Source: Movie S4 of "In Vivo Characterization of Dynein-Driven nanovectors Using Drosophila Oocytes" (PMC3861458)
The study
The authors inject fluorescent 100 nm polystyrene beads (fluospheres, FS) into living Drosophila oocytes and film them. The beads carry different short peptides, attached through a polyethylene glycol (PEG) spacer, to test whether peptides that bind the dynein light chain LC8 can link a cargo to the motor dynein.

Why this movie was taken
It tests one peptide, WT(Y-2), whose sequence was predicted by modelling to bind LC8 slightly better than the natural dynein intermediate chain peptide. The beads (FS-PEG-WT(Y-2), label in red; shown in red to yellow) were injected into an oocyte expressing nls-GFP, which marks nuclei (green). Single panel. The printed clock (hh:mm) runs from 00:05 to 01:17 over 25 frames, about 3 min per frame if evenly spaced; the paper states one image every 5 min and a start about 30 min after injection, so the interval and the clock's zero are unsure. In the paper's figures dorsal is up and posterior right; this is not stated for the movie. Scale bar 25 µm.

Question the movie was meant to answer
How are the injected beads distributed in the oocyte, and does this change over time?

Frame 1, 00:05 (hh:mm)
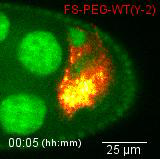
The oocyte sits at the posterior end of this egg chamber, served by nurse cells whose large nls-GFP-filled nuclei lie anterior to it and wrapped in a follicle epithelium. Its own smaller nucleus, about 9 µm across, already occupies an anterior corner, presumably the dorsal one, so the oocyte is polarized, probably around stage 8-9. From other work, microtubules at stage 9 grow mostly from the anterior and lateral cortex in a nearly random network with a weak posterior bias of plus ends (PMC5125753). Dynein helps bring *gurken* and *bicoid* mRNA to the anterior, but anchoring matters too: *bicoid* particles move without clear anterior bias and are then held there (PMC5125753), and *gurken* is trapped near the nucleus (PMC2980492). The experiment asks whether a peptide that grips LC8 can recruit this motor to an inert bead; if it does, beads should gather anteriorly and perhaps around the nucleus. LC8 also binds the dynein intermediate chain, so whether it can bridge motor and cargo is not a given.

The beads are now spread unevenly through the oocyte. Most form a dense mass in the half away from the nucleus, probably the injection deposit still dispersing. Sparser beads reach toward the posterior, line parts of the anterior margin and border the nucleus, which excludes them. That anterior line could be early transport, but one frame cannot separate it from injection spread or simple filling of the cell.

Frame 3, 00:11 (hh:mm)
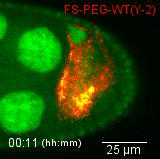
The oocyte is breaking up the injected deposit and holding beads along its anterior margin. In about six minutes the dense mass has shrunk and pulled away from that margin, leaving a sparser zone behind a distinct, nearly continuous band that runs up to the nucleus. Beads now also line the nucleus's anterior side and the cortex beside it, while the middle of the oocyte has filled with a thin haze.

Diffusion and slow cytoplasmic streaming could move 100 nm beads several micrometres in this time, so they may explain the haze. They do not readily explain a band denser than the cytoplasm just behind it. That pattern favours delivery to, or trapping at, the anterior cortex, as expected if LC8 couples beads to dynein, though cortical stickiness would look similar. Some of the deposit may simply have left the focal plane. Clumps persist toward the posterior, so any anterior bias is still partial.

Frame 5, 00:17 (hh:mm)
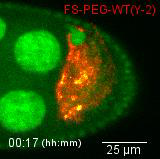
The oocyte's cytoplasm is now redistributing the beads while its anterior cortex keeps hold of some. The deposit first shifted toward the anterior corner farthest from the nucleus, then broke up, leaving small clumps there and others mid-oocyte. The posterior clumps have faded into a thin haze. Clumps appear and vanish several micrometres apart within about three minutes, too fast for dense aggregates to diffuse. They are probably being carried by slow, disordered cytoplasmic movement, which at stage 9 depends on kinesin (PMC2034408), or are moving through the focal plane.

Against this mixing, the anterior band stays in place but its two ends diverge. The far stretch dims by about a tenth, in step with the thinning pool, while the strip on the nucleus's anterior side becomes about 40% brighter. That suggests beads are beginning to build up beside the nucleus, although haze drifting in from mid-oocyte adds to the signal there. Retention at the cortex is supported; whether dynein delivers the beads is not shown. The anterior bias is also clearer because the posterior has thinned, which could reflect anteriorward transport, dispersal or loss from focus.

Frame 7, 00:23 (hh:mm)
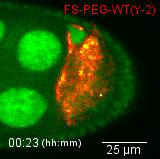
The oocyte's cytoplasm is sweeping free beads toward the nucleus's side of the cell, while the beads at the anterior cortex stay put and increase beside the nucleus. Free signal first rises as a haze beside the nucleus, then by 00:23 condenses into a broad, clumpy mass along its posterior side, with a trail back through mid-oocyte. The opposite anterior corner has lost most of its clumps. The densest part lies some 15 µm from where it was six minutes earlier, but the pool's centre has moved only about 5 µm, so the net drift is roughly 15 nm/s: plausible for slow streaming and far below dynein's running speed, although stop-and-go transport or entry into the focal plane remains possible.

The contrast with the cortex is informative. The cytoplasm just behind the anterior band has thinned, yet the band persists, thinning in its middle stretch. The strip on the nucleus's anterior side gains another third or so, and the cap on its cortical side doubles and forms a bright spot. The nucleus lies between that cap and the incoming mass, so simple spill-over is a poor explanation, and continued local capture is favoured over simple filling. The new mass itself lies away from the anterior cortex, so its arrival is not evidence of anterior delivery by dynein.

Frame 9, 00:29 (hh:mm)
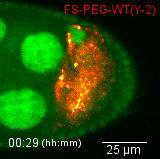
The oocyte's cytoplasm is carrying free beads back out of the nucleus's side of the cell, so the earlier sweep was a passing excursion rather than delivery to the nucleus. The mass beside the nucleus first spreads into a column through mid-oocyte. By 00:29 the densest signal is an oblique streak in the half away from the nucleus. The streak may have formed from beads already in that column, so the pool's centre is the safer measure: it moves back about 6 µm in six minutes, around 16 nm/s. This reversal fits the slow, disordered streaming described at these stages better than steady minus-end transport, though the nurse nuclei also shifted slightly, so a change of focal plane may contribute.

The anterior beads do not follow this motion. They hold as two segments, one beside the nucleus and one farther along, with the stretch between them nearly bare. The strip and cap beside the nucleus brighten by a further 10-15% while the cytoplasm just posterior to the nucleus loses about a quarter of its signal. Beads are therefore probably still being captured or compacted there, at patchy sites; whether dynein brought them remains open.

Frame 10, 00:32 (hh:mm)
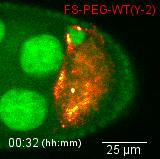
The oocyte's cytoplasm is still carrying free beads away from the nucleus. The region just posterior to the nucleus has thinned to a haze, while dense clumps now sit toward the opposite anterior corner, and the pool's centre has moved about 4 µm in three minutes, roughly 25 nm/s. One compact bright aggregate offers a possible tracer: if it is the same clump in both frames, it moved about 14 µm, roughly 80 nm/s, three times faster than the pool. It travelled roughly parallel to the anterior margin rather than into it, which fits a faster strand of flow better than a direct run to the anterior cortex. Two frames cannot rule out motor-driven steps or two different clumps passing through focus.

The anterior cortex again keeps its beads in place. The strip by the nucleus is shorter and a little brighter, now about twice as bright as at 00:11, and the cap on the cortical side of the nucleus has also gained. The far segment is unchanged, with the bare stretch still between them. Accumulation is thus real but local to the nucleus, and it continues even as the free pool flows away from it. That points to capture or delivery at this corner, without identifying dynein as the cause.

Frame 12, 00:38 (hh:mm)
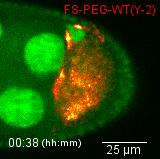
The oocyte is now sorting its beads more clearly into a cortex-held set and a free set. Around the nucleus, the beads on its anterior and cortical sides form bright strips, the cortical-side one about 30% brighter than six minutes ago, and a patch on the lateral cortex just posterior to it now stands out. Over the same time the cytoplasm just behind the nucleus has lost about a quarter of its signal, so the gain is not overflow from a richer pool nearby. Accumulation at both anterior and lateral cortex matches where minus ends are enriched in other work, so dynein-linked capture is plausible, though nonspecific sticking or a focus shift could also sharpen these patches.

Free beads stay in the half away from the nucleus, where they have rearranged into an arc around a sparser centre, perhaps a slow streaming eddy. The far anterior segment persists at much the same brightness but has narrowed. The bright aggregate is gone by 00:35, which makes the 80 nm/s estimate from it unreliable; it may simply have crossed the focal plane.

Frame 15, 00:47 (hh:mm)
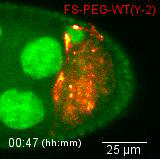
The oocyte keeps its cortical beads fixed while it moves and coarsens the free ones. The sparse centre of the earlier arc fills in by 00:41, so the possible eddy was brief at most. The densest free patch leaves the anterior corner farthest from the nucleus and drifts posteriorly along that side. If it is one population, it moved about 12 µm in nine minutes, roughly 20 nm/s. That is slow and away from the anterior cortex, which suits weak streaming better than minus-end transport.

By 00:47 the free pool looks patchier, with a few compact bright spots mid-oocyte and near the nucleus. Beads may be clustering, perhaps because dimeric LC8 can bind peptides on two beads, though clumps could also have entered focus as the tissue shifted slightly.

The cortical sites now behave differently from one another. The strip on the nucleus's anterior side gains nearly a fifth while the free pool dims by about a tenth; the cap on its cortical side and the far anterior segment hold almost steady. Stable retention alone does not explain a site that keeps gaining, so capture or delivery is still going on there, with dynein a plausible but unseen cause.

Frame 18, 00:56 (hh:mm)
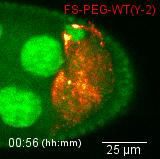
The oocyte is spreading its free beads more evenly while its cortical beads become better defined beside the nucleus. By 00:53 the patchy pool has smoothed into haze plus an oblique streak, which then broadens, so the coarsening I linked to LC8 crosslinking was not sustained. One compact aggregate, if it is the same one throughout, stays within about 3 µm while the haze rearranges, suggesting weak local flow or tethering.

At the nucleus's anterior side, the strip thickens early into a bright wedge between cortex and nucleus and stays that way. On the lateral side, the separate patches join into a nearly continuous line. Haze now reaches the posterior cortex, yet no comparable layer forms there, which makes uniform cortical stickiness less likely and favours regional capture, as expected where minus ends are enriched. The far anterior segment broadens inward only at 00:56, perhaps from nearby free beads or a focus shift. Dynein-linked capture fits, but is not demonstrated.

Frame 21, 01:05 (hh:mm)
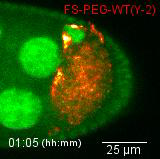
The oocyte is now concentrating beads at its anterior cortex while its free pool becomes finer and more even. The wedge beside the nucleus grows brighter and more compact, and its tail along the anterior margin shortens, so part of the gain may be local compaction. The far anterior segment changes more: its broad inner bulge narrows by 01:02, then its end nearer the nucleus brightens by 01:05. Progressive gathering against the cortex, as the oblique streak in the free pool disperses, fits net capture better than the earlier fluctuations did. Dynein moving LC8-bound beads toward minus ends could do this, as could flow feeding an anterior trap; slight tissue movement may also contribute.

The lateral line has split again near the nucleus, so its joining was not lasting. The compact aggregate fades and is lost by 01:02, weakening the case for tethering. The posterior cortex still gathers only scattered beads, so the bias remains regional.

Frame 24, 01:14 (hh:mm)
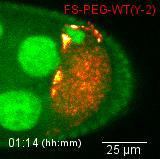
The oocyte is still packing beads into a few sites along its anterior and lateral cortex, while its free pool stays dispersed. The far anterior segment has resolved into two compact foci: the outer one brightens by 01:08, the larger one has sharpened further by 01:14, and the haze around them has thinned. This extends the gain seen at 01:05, making a passing fluctuation less likely. Local compaction and fresh capture would look alike, however, and the free pool is not clearly depleted.

The wedge beside the nucleus holds steady. The lateral patch has gathered into brighter foci, and a thin beaded line links it to the nucleus's cap again, so the earlier split was probably a focus fluctuation rather than real detachment.

The anterior stretch between wedge and far segment remains bare, suggesting that capture sites are unevenly distributed, perhaps following local microtubule minus ends. The posterior cortex still builds no comparable layer. Regional capture is now well supported; dynein remains a likely but untested cause without a control bead.

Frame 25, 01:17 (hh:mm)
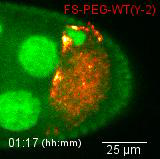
The oocyte keeps its beads at the same anterior and lateral cortical sites, but does not pack them any further. The far anterior segment is a little dimmer and more diffuse, with its outer focus nearly lost, yet it remains brighter than at 01:02, so much of its late gain is kept. The wedge beside the nucleus is essentially unchanged, and the lateral patch has loosened by about a fifth. The oocyte nucleus has moved about 1 µm while the nurse nuclei have not, so the change is probably a small local shift rather than release of beads.

The free pool remains dispersed apart from two small bright spots, and the posterior cortex still has no bead layer. Over the whole movie, the oocyte has dispersed a dense deposit and built up beads around its nucleus, whose share of the bead signal in this plane rose from about 2% to 13%, while holding others along the far anterior margin. Other work places minus ends in these regions, so this fits LC8-linked dynein capture, but the large free pool shows that capture is incomplete. Control beads or dynein disruption would be needed to separate motor delivery from local trapping.

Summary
The oocyte turned a dense injection deposit (00:05) into two bead populations: a mobile cytoplasmic pool and a set held at the anterior and lateral cortex. By 00:11 beads already lined the anterior margin. The free pool then swept toward the nucleus (00:23), back again (by 00:32), and gradually became an even haze (by 01:17). Its centre moved only about 15-25 nm/s. These reversals fit the slow, disordered, kinesin-dependent streaming known at stage 9 (PMC2034408), though focus shifts limit any speed estimate.

The cortical beads did not follow this motion. Beads accumulated beside the nucleus almost steadily from the start until about 01:05, then levelled off. The strip on its anterior side became about fivefold brighter and thickened into a wedge; the cap on its cortical side rose by a similar or larger factor. The far anterior segment mostly held its level and brightened modestly after 01:02. The posterior cortex received haze but built no comparable layer.

In other work, microtubules grow mainly from the anterior and lateral cortex, and dynein-dependent movement plus anchoring localizes *bicoid* mRNA at the anterior (PMC5125753). Beads whose peptide engages LC8 could be carried and held in the same way, while streaming mixes the rest. The movie fits this mechanism, but does not show dynein acting.

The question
The movie answers the distribution question clearly within this focal plane. Beads change from an off-centre mass (00:05) to discrete accumulations along the anterior margin, around the nucleus and on the adjacent lateral cortex, plus a diffuse pool (00:38, 00:56, 01:17). The sites around the anterior and cortical sides of the nucleus rise from about 2% to 13% of the in-plane bead signal. Total bead signal is nearly constant after 00:11 and nurse-nucleus GFP is steady after 00:20, so a change of display gain is unlikely. The gain continues while the cytoplasm behind the nucleus thins (00:23-00:38). Net accumulation beside the nucleus is therefore well supported; along the far margin the evidence is mainly for retention.

Whether WT(Y-2) links beads to dynein is not answered by this oocyte alone, because it has no control bead or dynein disruption and individual runs cannot be resolved. Other movies of the same paper help. WT(Y-2) beads form no anterior band when the oocyte expresses WT(Y-2)-GFP, but do so with a control GFP peptide, as expected if they compete for LC8 (Movie S8). Beads without peptide or with a mutant peptide form no continuous anterior line (S1, S5), and DIC beads stay scattered with colcemid (S6). Peptide specificity is thus supported; dynein itself is still inferred.

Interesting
1. Beads collect most strongly between the nucleus and the nearby cortex, and less along the rest of the anterior margin (00:38-01:17). This resembles *gurken* mRNA, which other work explains by repeated anterior transport plus trapping near the nucleus (PMC2980492). A bead carrying one short peptide presumably lacks *gurken*'s own anchor, so local minus ends or another trap may suffice. I am confident of the pattern, not the cause. Imaging microtubules and dynein alongside control beads, with dynein inhibited, would test it.

2. A stretch of anterior margin facing a nurse cell stays nearly bare between two bead-rich segments. The WT(Y-2) beads in Movie S8 are also densest at the two anterior corners, where other work finds minus ends and *bicoid* mRNA most concentrated (PMC5125753). The segments could be an anterior ring seen in section; ring-canal inflow or missing anchors are alternatives. I am fairly confident of the gap in this plane. Z-stacks with minus-end, ring-canal and actin markers would show whether it is a ring.

3. The free pool persists while accumulation beside the nucleus levels off after about 01:05. Beads may carry too little accessible peptide, cortical sites may saturate, or release may balance capture. My confidence is low. Varying bead dose and peptide density, with photobleaching of a cortical patch to measure exchange, would separate these.

